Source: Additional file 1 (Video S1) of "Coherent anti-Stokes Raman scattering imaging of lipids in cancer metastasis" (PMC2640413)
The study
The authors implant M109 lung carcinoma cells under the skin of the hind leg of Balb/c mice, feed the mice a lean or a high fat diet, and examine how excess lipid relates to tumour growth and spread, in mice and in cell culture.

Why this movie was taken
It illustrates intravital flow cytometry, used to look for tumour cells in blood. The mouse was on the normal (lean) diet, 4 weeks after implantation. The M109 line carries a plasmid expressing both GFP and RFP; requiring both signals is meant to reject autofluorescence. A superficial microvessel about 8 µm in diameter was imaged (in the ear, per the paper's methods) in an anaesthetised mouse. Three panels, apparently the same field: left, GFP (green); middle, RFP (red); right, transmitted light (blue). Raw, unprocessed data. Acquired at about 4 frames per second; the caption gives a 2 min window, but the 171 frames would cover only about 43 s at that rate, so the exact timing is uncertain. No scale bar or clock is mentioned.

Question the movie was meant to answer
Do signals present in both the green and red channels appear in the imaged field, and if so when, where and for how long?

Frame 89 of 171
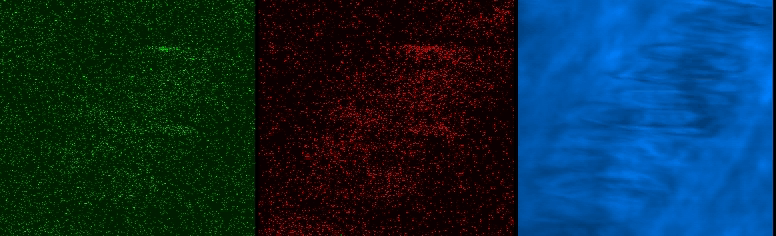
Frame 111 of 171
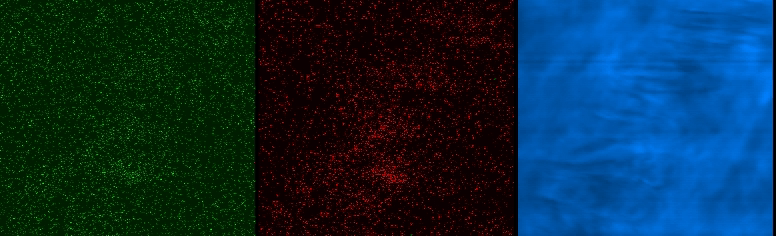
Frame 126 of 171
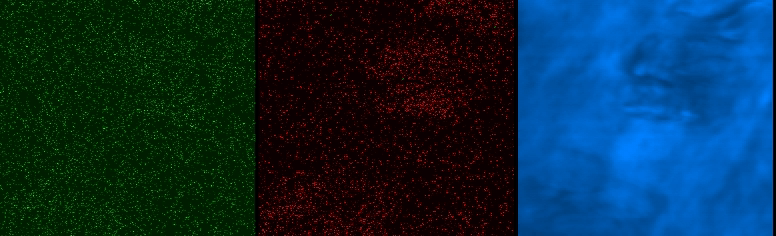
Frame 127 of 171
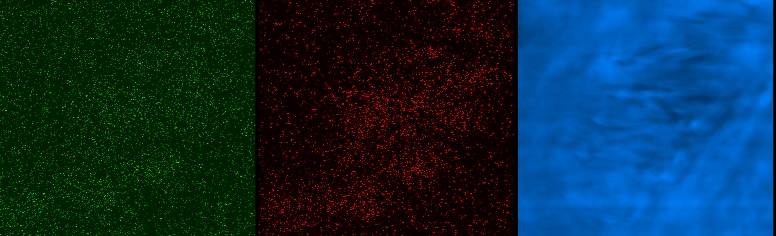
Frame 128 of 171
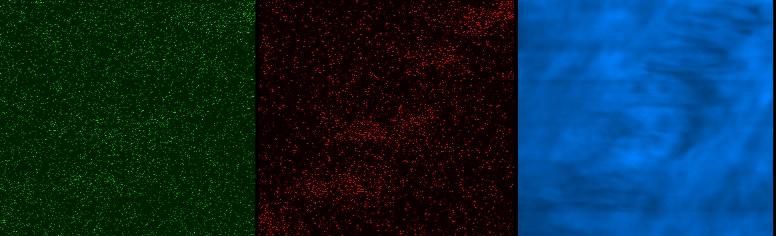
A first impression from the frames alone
Two cell-like outlines lie side by side, so the vessel may be wider than 8 µm. Seen: in frame 112 two rounded, dark-rimmed outlines lie abreast on the same scan lines, each taking only about a quarter to a third of the lumen's breadth. Frame 122 also shows a dark body and a ring-like outline abreast. Width along a scan line is little distorted by flow. Established: mouse red cells are about 6 µm across and pass an 8 µm capillary nearly in single file. Inference: if these are face-on red cells, the lumen is nearer 15 µm or more, perhaps a small venule. My size estimates for the pairs would then roughly double, toward small leukocytes, and my concentration estimates would fall. Edge-on or folded red cells are the main alternative.

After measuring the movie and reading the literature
Two blood cells sometimes seem side by side
In one clear frame, and perhaps one more, two blood-cell outlines seem to lie side by side in the imaged vessel, but other outlines cross most of it, so the movie does not show that the vessel is wider than the stated 8 micrometres.

What is missing comes first: the pixel size is not available, no labelled red cells or plasma were imaged, and there is no second movie. The vessel's absolute width therefore cannot be decided, and my own indirect test failed its control.

The paper counts tumour cells in ear veins of about 8 µm, chosen so that ~5 µm cells pass in single file. The first reader saw outlines side by side and inferred a lumen of 15 µm or more.

The outlines are real: 147 closed outlines in the vessel against 1 in control tissue of half the area. One frame of 171, frame 122, shows a clear side-by-side pair: a body about 36 px wide beside a ring about 60-70 px wide. In frame 112 the two obvious outlines are stacked; a fainter abreast pair shares one dark boundary and may be one cell. The detector flagged four further frames, but on viewing none convinced me, and frame 107 looks like the two ends of one lumen-wide object.

Other measurements go against a wide vessel. Most outlines (127 of 147) are narrower than half the scan-line chord, but that includes fragments, and five measure 72-85 px inside the rim, so some objects cross most of the lumen. I first took the lack of coherence between the two sides of the lumen as evidence against single file. Adding internal texture to simulated single-file cells removes that coherence as well (0.11-0.20, against 0.15-0.16 real), so the test says nothing either way.

The lumen is 83-108 px across. At 8 µm, the outlines in the two frames are 2.7-5.8 µm and the five widest 5.3-8.2 µm. Both suit ordinary blood cells at different tilts. If the 45-52 px outlines were face-on 6 µm red cells, the lumen would be 9.6-14 µm, but the widest outlines would then be 8-11 µm, which would need merged cells or leukocytes. The 15 µm estimate also uses the oblique chord, about 1.3 times the diameter.

Abreast passage at 8 µm is not excluded: opened simulations place the single- to multi-file change near a vessel/cell ratio of 1.5, and at 1.25 in dense blood; 8 over 6 µm is 1.33. I put a lumen near 8-9 µm at 50%, 9-12 µm at 30%, and pairs that are parts of one cell or overlapping depths at 17%.

The source figure of the assay, Fig. 3B, shows cells one at a time. The paper reports no abreast cells in the passages read. What remains is a small caution about the single-file premise, resting on one clear frame. Nothing here tests the tumour-cell counts.

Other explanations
1. Wider lumen, 9-12 µm, with staggered cells (about 30%). For: if 45-52 px outlines are face-on 6 µm red cells, lumen is 9.6-14 µm. Against: on that scale (0.115-0.133 µm/px) the five widest outlines are 8-11 µm inside the rim, too wide for one red cell unless they are merged cells or leukocytes.
2. The pairs are two parts of one cell, or cells overlapping at different depths in unsectioned transmitted light (about 17%). For: frame 107 looks like this and frame 112 shares a boundary. Against: two rims in frame 122.
3. Lumen of 15 µm or more (about 3%). The reader's figure is inflated by using the scan-line chord of an oblique vessel, about 1.3 times its diameter.
4. Scan artefact producing the outlines: rejected, as they are absent from static tissue (1 against 147); flow distorts mainly the slow axis (inference; related distortion).

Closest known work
PMC5511268 (opened): simulated red cells, single file at vessel/cell ratio 1.0-1.25, mixed at 1.5, and reports of multi-file at 1.25 with dense blood. Same phenomenon; computed, 8 µm cells. PMC4059650 (opened): label-free red cells in mouse vessels including ear, distorted by flow relative to scan; not about files. PMC6610068 (opened): correction of red-cell size along the axis. PMC10059927 (not opened, abstract only): confocal line-scan in vivo flow cytometry. What is left as new is at most an example in this one movie.

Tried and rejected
Cross-lumen coherence as evidence against single file: withdrawn, because textured single-file simulations match the real values. Automatic pairs: 0 of 4 convincing on viewing. As a detector control, false pairs appeared in 0 of 15 simulated single-file frames at each of three textures, and pairs in 15, 3 and 1 of 15 staggered frames; so it is specific in simulation but insensitive, and it was still misled by real frames. Horizontal autocorrelation: no second peak. Pixel size from power spectrum: not possible. Axis angle from fluorescence variance (73-74 deg) rejected against the visible band; 50 deg used, with 56 deg from transmission SD.

